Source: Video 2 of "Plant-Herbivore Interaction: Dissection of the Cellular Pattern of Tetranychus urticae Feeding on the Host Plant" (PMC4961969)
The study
The authors use video, histology and microscopy to examine how the two-spotted spider mite feeds on bean and Arabidopsis leaves, and what feeding does to the plant tissue.

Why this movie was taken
It is one of three recordings used to define and time a single feeding event. Adult females of the London strain, starved for 12 h, were placed ten at a time on a leaf disk 1.5 cm across and filmed through a dissecting microscope with a Canon EOS Rebel T5i camera. The leaf is taken to be bean, because the companion movie of the same mite is labelled so. Single view in natural colour, no stain or fluorescent marker; three mites are in the frame. The printed clock, read as minutes:seconds, runs from 05:18 to 05:48, which fits roughly real-time playback. No scale bar. The paper does not say which mite is to be followed.

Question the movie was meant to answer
What do the mites' head and body do during this interval, and can the limits of a feeding event be recognised from it?

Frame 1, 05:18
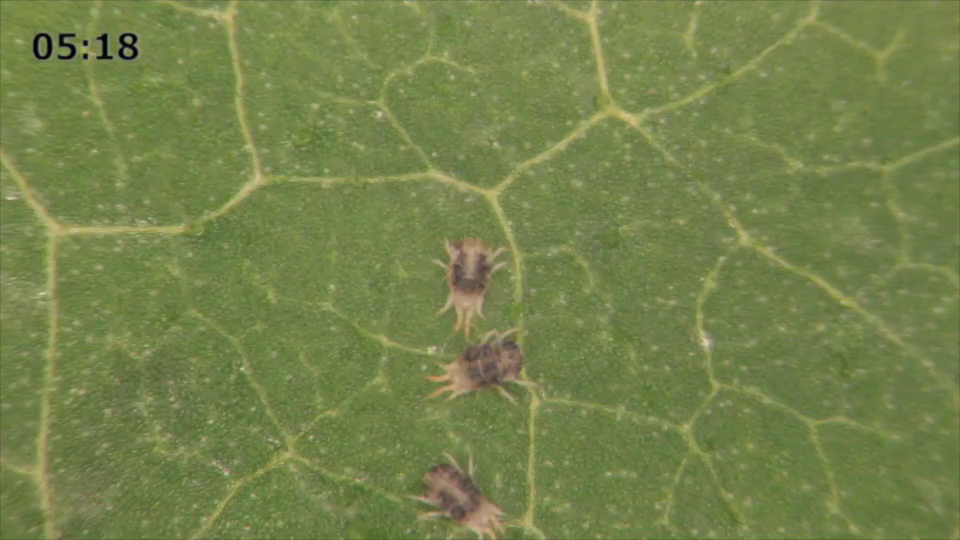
Three adult spider mites stand on a leaf whose veins divide the green mesophyll into small islands. The mites feed on single cells. From other work, a female pushes out a fine stylet from under the head, threads it between epidermal pavement cells or through a stoma and sucks out a mesophyll cell, with little harm to the epidermis [PMC11288753]. The stylet is hidden beneath her, so the recording has to infer a feeding event from posture: probably head down and body still while the stylet is in, then lifting or stepping away when it is out.

All three now stand on the blade between or beside the veins. Their paler front ends and forward-reaching, orange-tipped forelegs show where the heads are: the upper mite faces the middle one, which faces away from the nearby vein at its rear, and the lower mite faces away from both. The companion recordings of this leaf share the same clock. They show the middle mite walking in and stopping here at about 00:20, then keeping this site for five minutes, mostly still apart from short shifts. She is therefore the mite to follow, and she has probably been feeding, although a long rest would look the same. Dark patches through the translucent body wall are probably gut contents, but they do not prove a fresh meal. The leaf's scattered pale specks cannot be assigned to feeding either.

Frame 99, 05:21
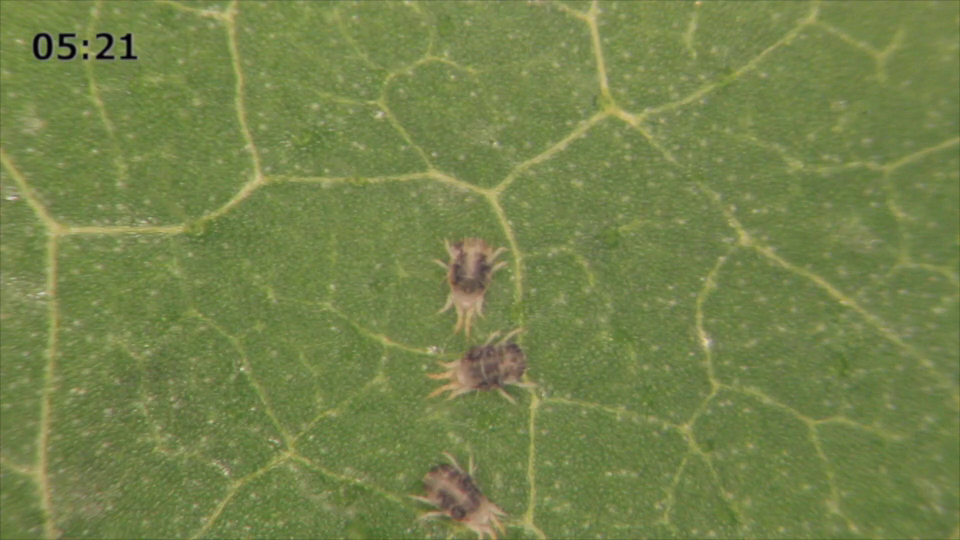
The middle mite shifts her body over feet that stay planted. Her trunk swings slightly around and her rear end moves a little back toward the vein, while the tips of her forelegs and most of her other legs keep their places on the leaf. She is therefore adjusting her posture, not walking, and her mouthparts remain over nearly the same small patch of mesophyll.

A female working a stylet probably needs this kind of leverage, with the legs as an anchor and the body setting the angle and pressure of the mouthparts. The shift could therefore be probing, repositioning or the start of withdrawal. It could also be simple resettling, or a reaction to the upper mite, whose forelegs reach close to her side without visible contact. From above, head height cannot be read, so this is not yet a feeding boundary.

The upper and lower mites hold their positions, which fits feeding or rest.

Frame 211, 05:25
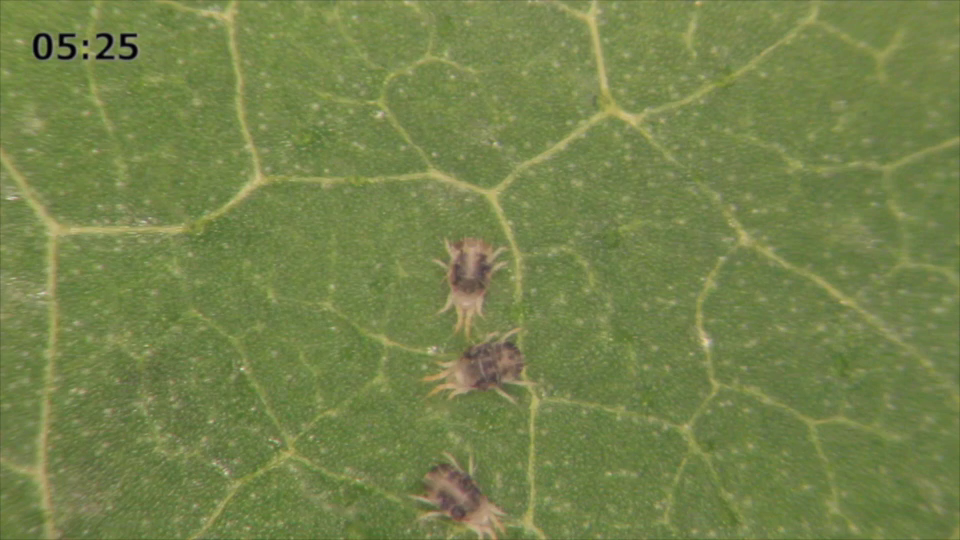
The middle mite rocks her body back and then forward over an almost fixed stance. Her trunk first turns a couple of degrees further to her right and edges back toward the vein. From about 05:24 it undoes that turn and comes forward, by roughly a twentieth of her body length, while the right foreleg takes hold a little farther ahead. Her hind feet keep their places, so this is a shift of weight with a small change of grip, not a walk to a new site.

Rocking over the same patch leaves her mouthparts within about one mesophyll cell width of where they were at 05:18, if she is about half a millimetre long. She could be re-angling an inserted stylet, or working it loose after her long stay, though resettling near her neighbour would look the same. The small movement need not pull a flexible stylet out, so body motion alone cannot mark the end of a feeding event.

The upper and lower mites stay planted, extending a stillness compatible with feeding or rest.

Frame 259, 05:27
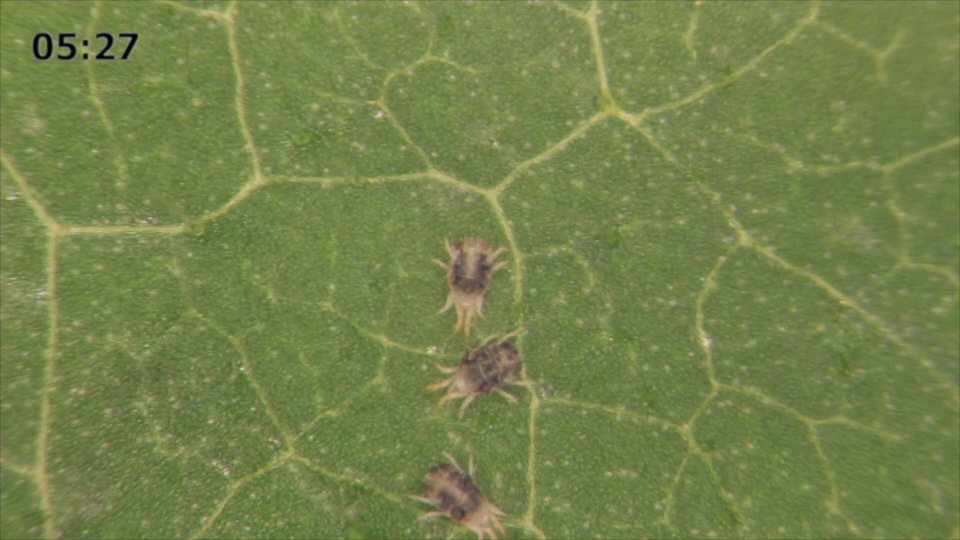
The middle mite now turns to her left by about 8 degrees, swinging her head away from the upper mite and over neighbouring mesophyll. Her hind feet stay braced near the vein while her front feet step round, and one left leg plants farther out to the side. She is pivoting about her rear, so this is no longer only a shift of weight over a fixed stance.

The swing carries her mouthparts roughly a tenth of her body length. If she is about half a millimetre long, that is one or a few mesophyll cell widths. Because she had first swung right, the swing ends only about one cell width to the left of where she stood at 05:18. A flexible stylet could therefore still be in, or she could be levering it out. Re-stepping the front feet is more than undisturbed feeding should need, so this is a candidate for the end of feeding, but withdrawal itself is not visible. Turning from her neighbour's forelegs would look the same.

The upper and lower mites remain planted, still compatible with feeding or rest.

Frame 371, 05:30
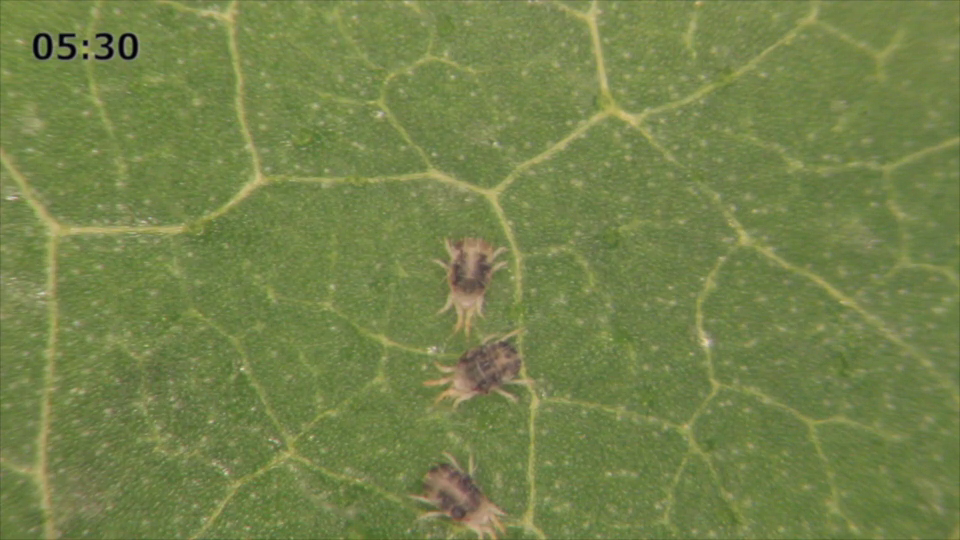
The middle mite swings partly back and then returns, so her left turn was not a final choice of direction. Her trunk turns about 6 degrees to her right by about 05:29, which nearly undoes the pivot. It then swings left again to about the same angle by 05:30, edging slightly forward. Her hind feet remain braced at the vein while her front feet re-step: the forelegs reach slightly farther ahead, and the left leg that had been planted wide is drawn forward and closer to her head.

The swings keep her mouthparts within about one mesophyll cell width of their 05:18 place, so she is working over one small patch and not walking away. She could be rocking a stylet loose, re-angling it, or testing the same spot again. No lowering or lifting of the head is readable from above, so none of these can be chosen.

The upper and lower mites hold position, still compatible with feeding or rest.

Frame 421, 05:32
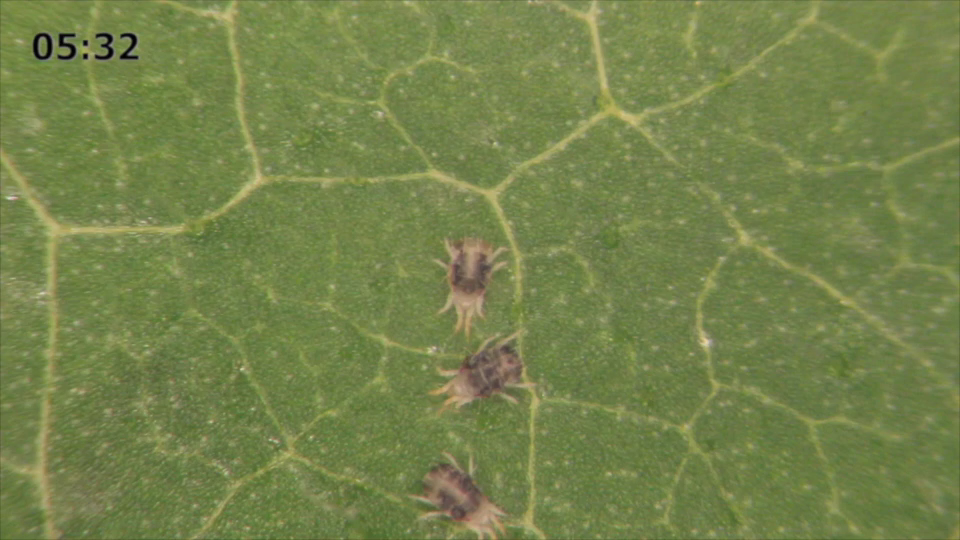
The middle mite shifts her trunk toward her left by roughly a fifteenth of her body length, turning only a few degrees at most. Her forelegs step round first and then hold. Her trunk follows late in the interval, sliding and perhaps rolling toward her left, which uncovers more of the two right hind legs while the hind feet stay braced by the vein. Her pale front end looks longer and narrower, which could mean that she is stretching forward or tilting her body; a top view cannot show whether her head has risen or dropped.

Placing the front feet and then bringing the trunk over carries her mouthparts about a tenth of her body length, farther from their 05:18 place than at any earlier moment. This strengthens the reading that her stylet is coming out or only briefly inserted, though shying from her neighbour's forelegs remains possible.

The upper and lower mites stay planted, still compatible with feeding or rest.

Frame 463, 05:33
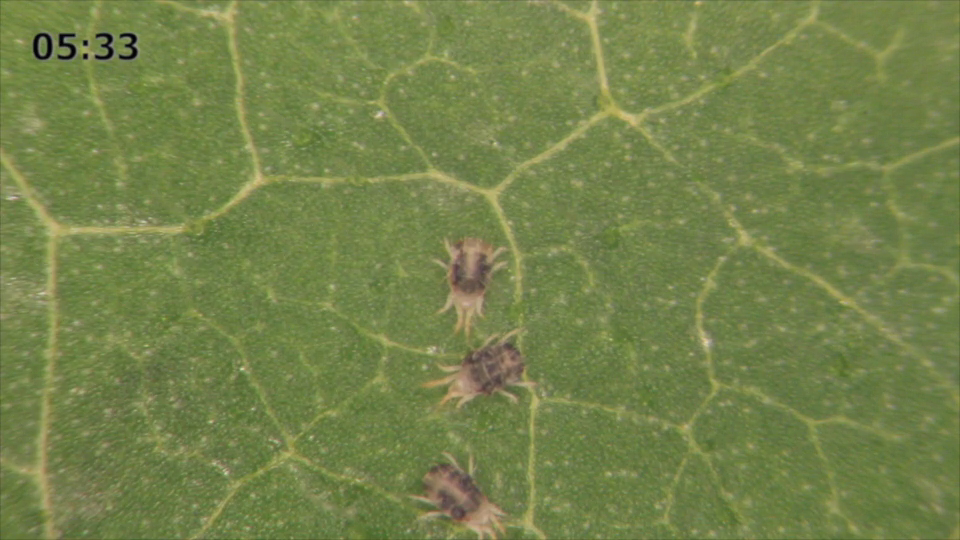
The middle mite does not carry her leftward shift further. After a brief hold she draws her trunk slightly back toward the vein and lets it swing a little to the right, undoing most of the shift and perhaps of the roll. Her forelegs step again, the right one now reaching well ahead, while her hind feet keep their grip by the vein. Her pale front end looks shorter and broader, so the stretch or tilt seen at 05:32 was short-lived.

Swinging the head one way and then back, with the forelegs taking new footing, fits either freeing a stylet or local testing of the leaf, probably by touch and chemical sense through the front legs. Swinging back toward her neighbour weakens, but does not exclude, the idea that she was shying away. Her mouthparts come back nearly to their earlier place, so no feeding boundary can be fixed here.

The upper and lower mites remain planted.

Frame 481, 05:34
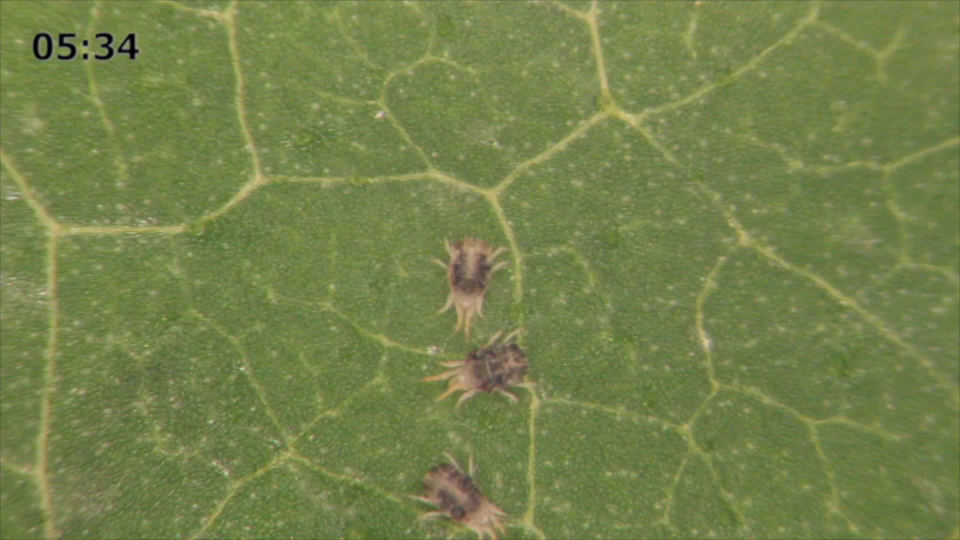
The middle mite swings her trunk about 7 degrees to her right and draws back toward the vein, in little more than half a second. Her forelegs are first carried back with the body, then re-step in turn just before 05:34: the right one lifts, swings out and plants ahead, and the left one then replants closer to its line. The second legs and the hind feet keep their places.

Replacing both front grips straight after drawing back looks like recovering a stance once the mouthparts have shifted, so her stylet could be coming free here. It could equally be a change of grip during local searching, or a simple shift of weight. The continued swing toward the upper mite's side further weakens the idea that she is avoiding her neighbour. Her head is still moving across the leaf, so settled feeding is unlikely.

The upper and lower mites remain planted.

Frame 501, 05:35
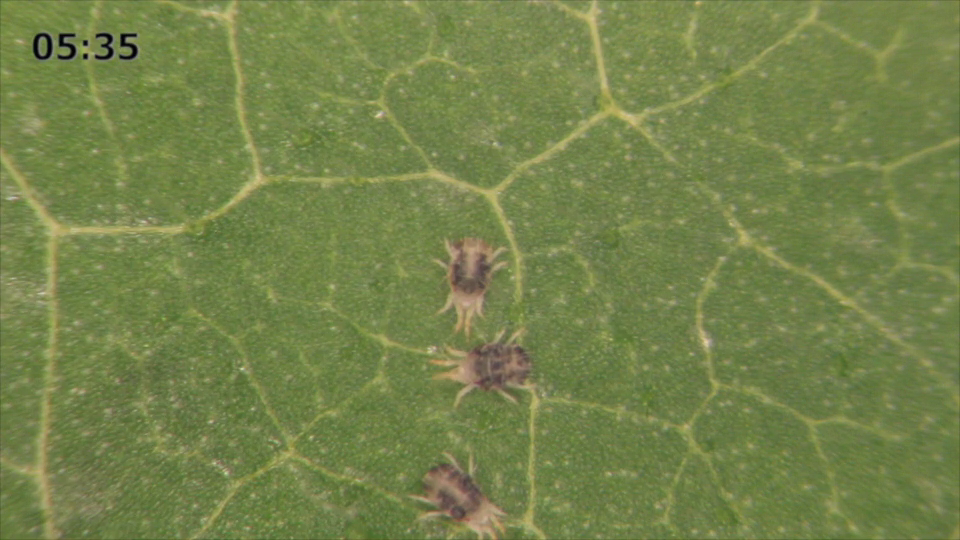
The middle mite makes her fastest turn so far, about 10 degrees to her right in roughly half a second. After holding almost still, she moves her right front legs first. Her trunk then swings right, and her left foreleg follows until both forelegs reach ahead, close together. The second left leg and the hind feet keep their grip, so she is again pivoting at the site, with little forward travel.

The turn carries her mouthparts roughly a sixth of a body length from their 05:18 place, farther than any earlier swing and probably several mesophyll cell widths. Her stylet is therefore more likely out than at any earlier moment, although withdrawal itself cannot be seen. She could be testing new entry points or squaring her front end for a probe, but lowered mouthparts would be hidden from above. Her right legs now lie nearer the upper mite's forelegs without visible contact, which makes simple avoidance less likely still.

The upper and lower mites remain planted, still compatible with feeding or rest.

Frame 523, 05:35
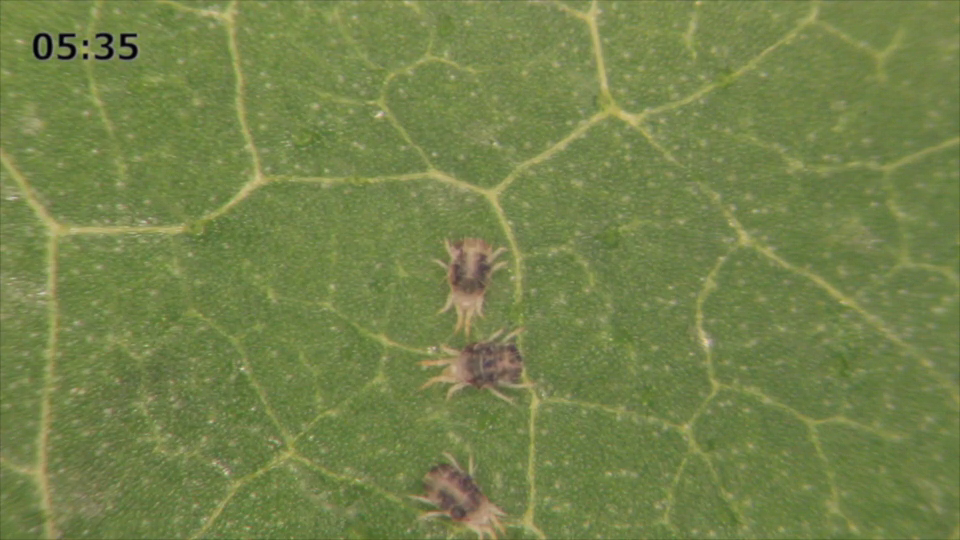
The middle mite now moves her whole body forward, in under a second, where earlier she mostly swung it about her rear. Her forelegs lead: both reach farther ahead, and the left one also swings outward, so the two that lay close together are now spread. Her trunk follows steadily, and her rear draws away from the vein. Her hind feet keep almost the same holds, so the hind legs trail out straighter behind her. She is advancing on a stretched stance and has not yet taken a full walking step.

The advance is perhaps a tenth or more of her body length, which would carry her mouthparts over about one or a few mesophyll cells. Her stylet is therefore probably out. She may be extending her search to fresh cells or starting to leave, and only a hind-foot release would favour departure. Last note's idea that she was squaring up for a probe is weakened.

The upper and lower mites remain planted.

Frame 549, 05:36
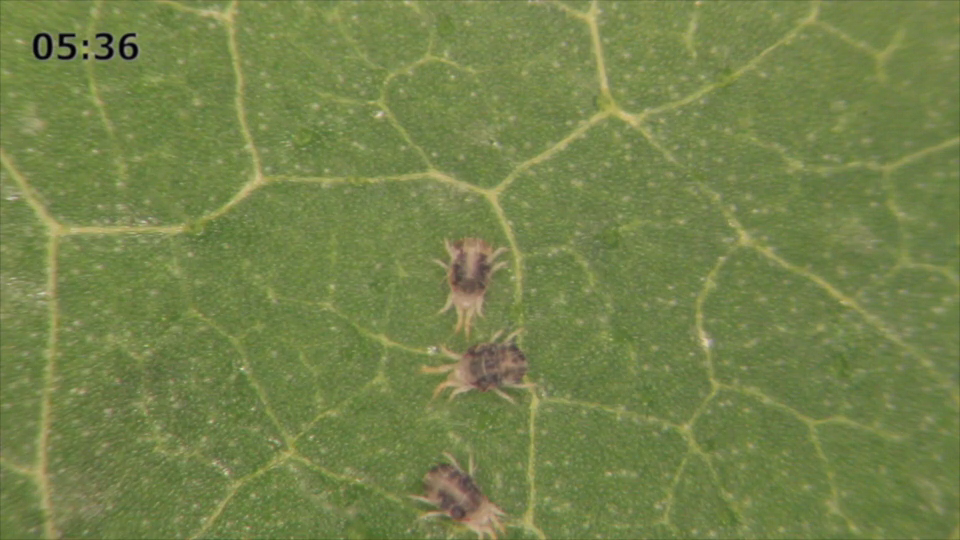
The middle mite does not follow her advance with departure: she settles partly back onto the stance she had stretched from. Her trunk returns toward the vein by roughly a twentieth of her body length, undoing about half of the advance, and in the second half of the interval it swings about 5 degrees to her left. Her hind feet never let go, so the release that would have favoured leaving does not come. Her forelegs keep working: the right one first reaches farther ahead and later draws back, while the left one pulls in and plants farther out to her left.

The small retreat and turn bring her mouthparts over yet another strip of the same patch. She is probably testing the leaf or shifting her balance, with the stylet out or only briefly inserted. The moving forelegs argue against calling this a feeding start.

The upper and lower mites remain planted.

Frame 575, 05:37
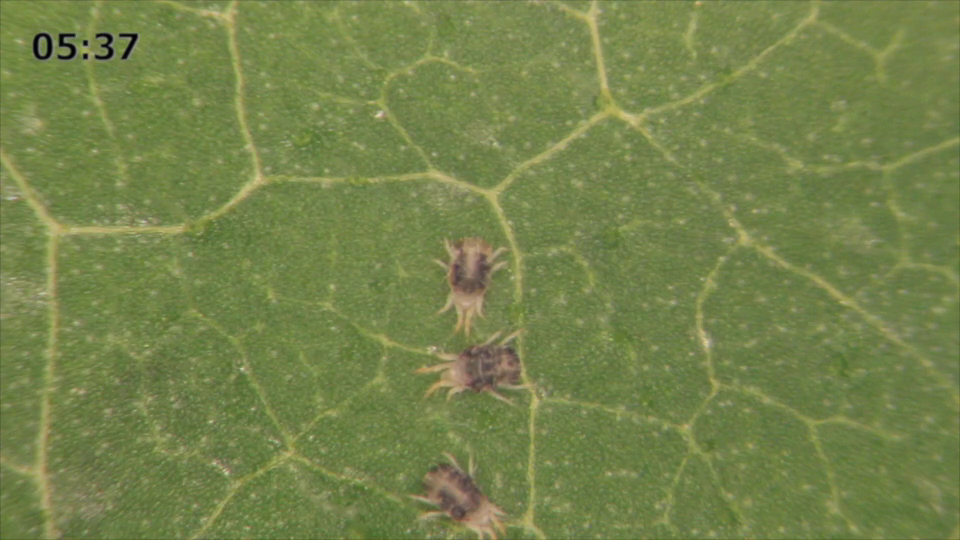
The middle mite moves forward again from the same hind-foot anchor, so her settling back at 05:36 was not the start of a settled probe. Her right front legs re-step early, the second one drawing in toward her head, and her trunk moves steadily with them, forward by about a twentieth of her body length. It turns slightly left at first and then a few degrees right. Later both forelegs take holds farther ahead, the right one before the left.

This second push probably means she is shuttling her mouthparts over one small patch, held by her hind feet, rather than walking off. The advance is perhaps about one mesophyll cell width, small enough that a flexible, shallowly inserted stylet might tolerate it, so she could also be leaning into a probe. The fresh foreleg holds favour searching, and no feeding boundary can be placed here.

The upper and lower mites remain planted.

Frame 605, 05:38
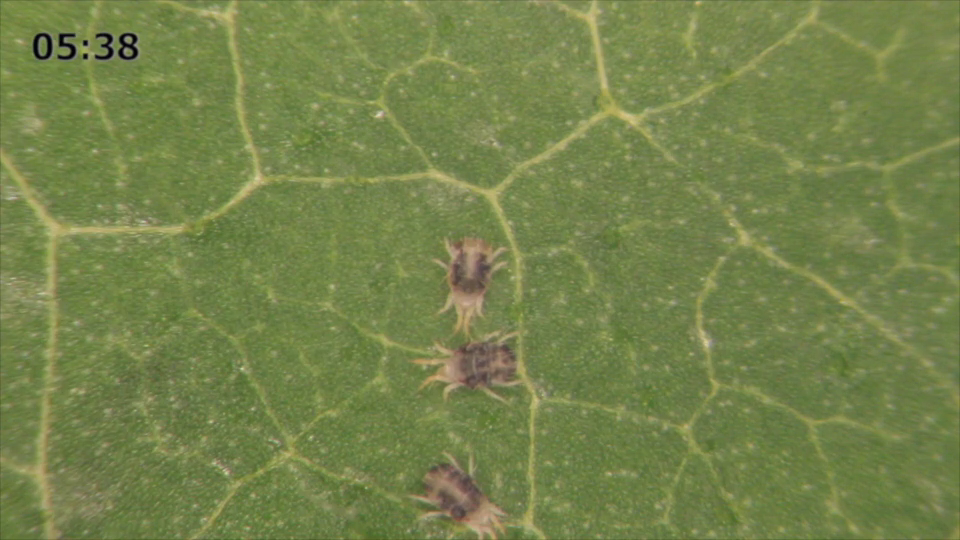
The middle mite lets go of a hind hold for the first time. Late in the interval her rearmost left foot lifts from the vein and plants about a tenth of her body length farther forward. Her trunk continues ahead at about the same pace as before and also shifts toward her right, by roughly a twentieth of her body length each way. Her forelegs keep changing holds, the second right leg steps outward, and the right foreleg finishes farther ahead and to her right. The other hind feet stay nearly where they were.

The hind-foot release makes this more than a reach from a fixed anchor, and favours moving on over probing in place. Her stylet is probably out. Her right flank now almost meets the upper mite's forelegs, and contact cannot be excluded. The upper mite nonetheless keeps her stance, which would fit a feeding mite but equally an undisturbed resting one. The lower mite also stays planted.

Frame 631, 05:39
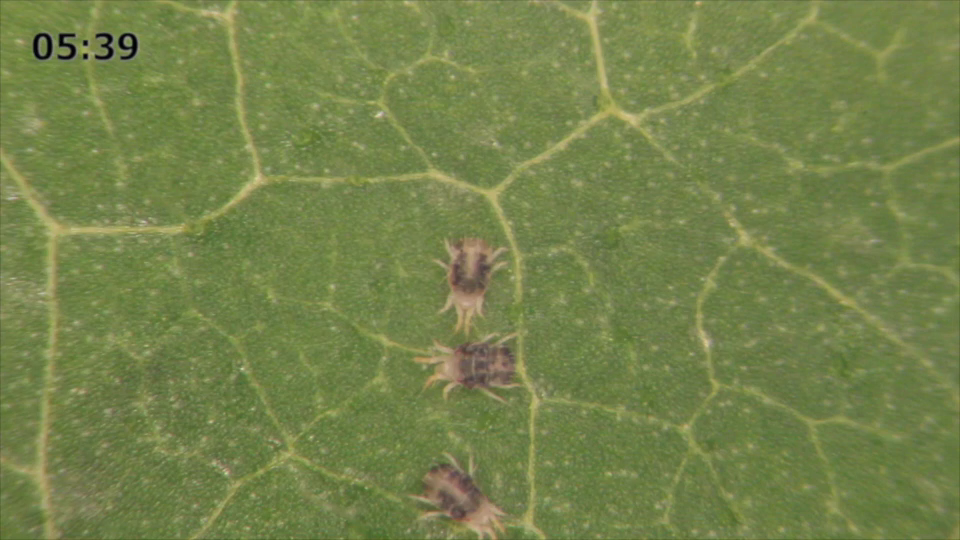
The middle mite slows her advance and her trunk eases slightly back toward her left. In the last quarter second it swings about 4 degrees to her right. With that swing her pale front end shows more fully between the forelegs, and the reddish eye spots lie more squarely across her path, so the change is mainly a turn and perhaps a little roll. Her rearmost left foot keeps the new hold it took in front of the vein, and the other hind feet stay put.

Bringing the front end square between gripping forelegs could place the mouthparts for a probe, but extending it to sample the leaf would look the same. The late swing shows that she has not settled, so no feeding start can be marked. A small gap now shows between her flank and the upper mite's forelegs, so she could also be easing away from a touch.

The upper and lower mites remain planted.

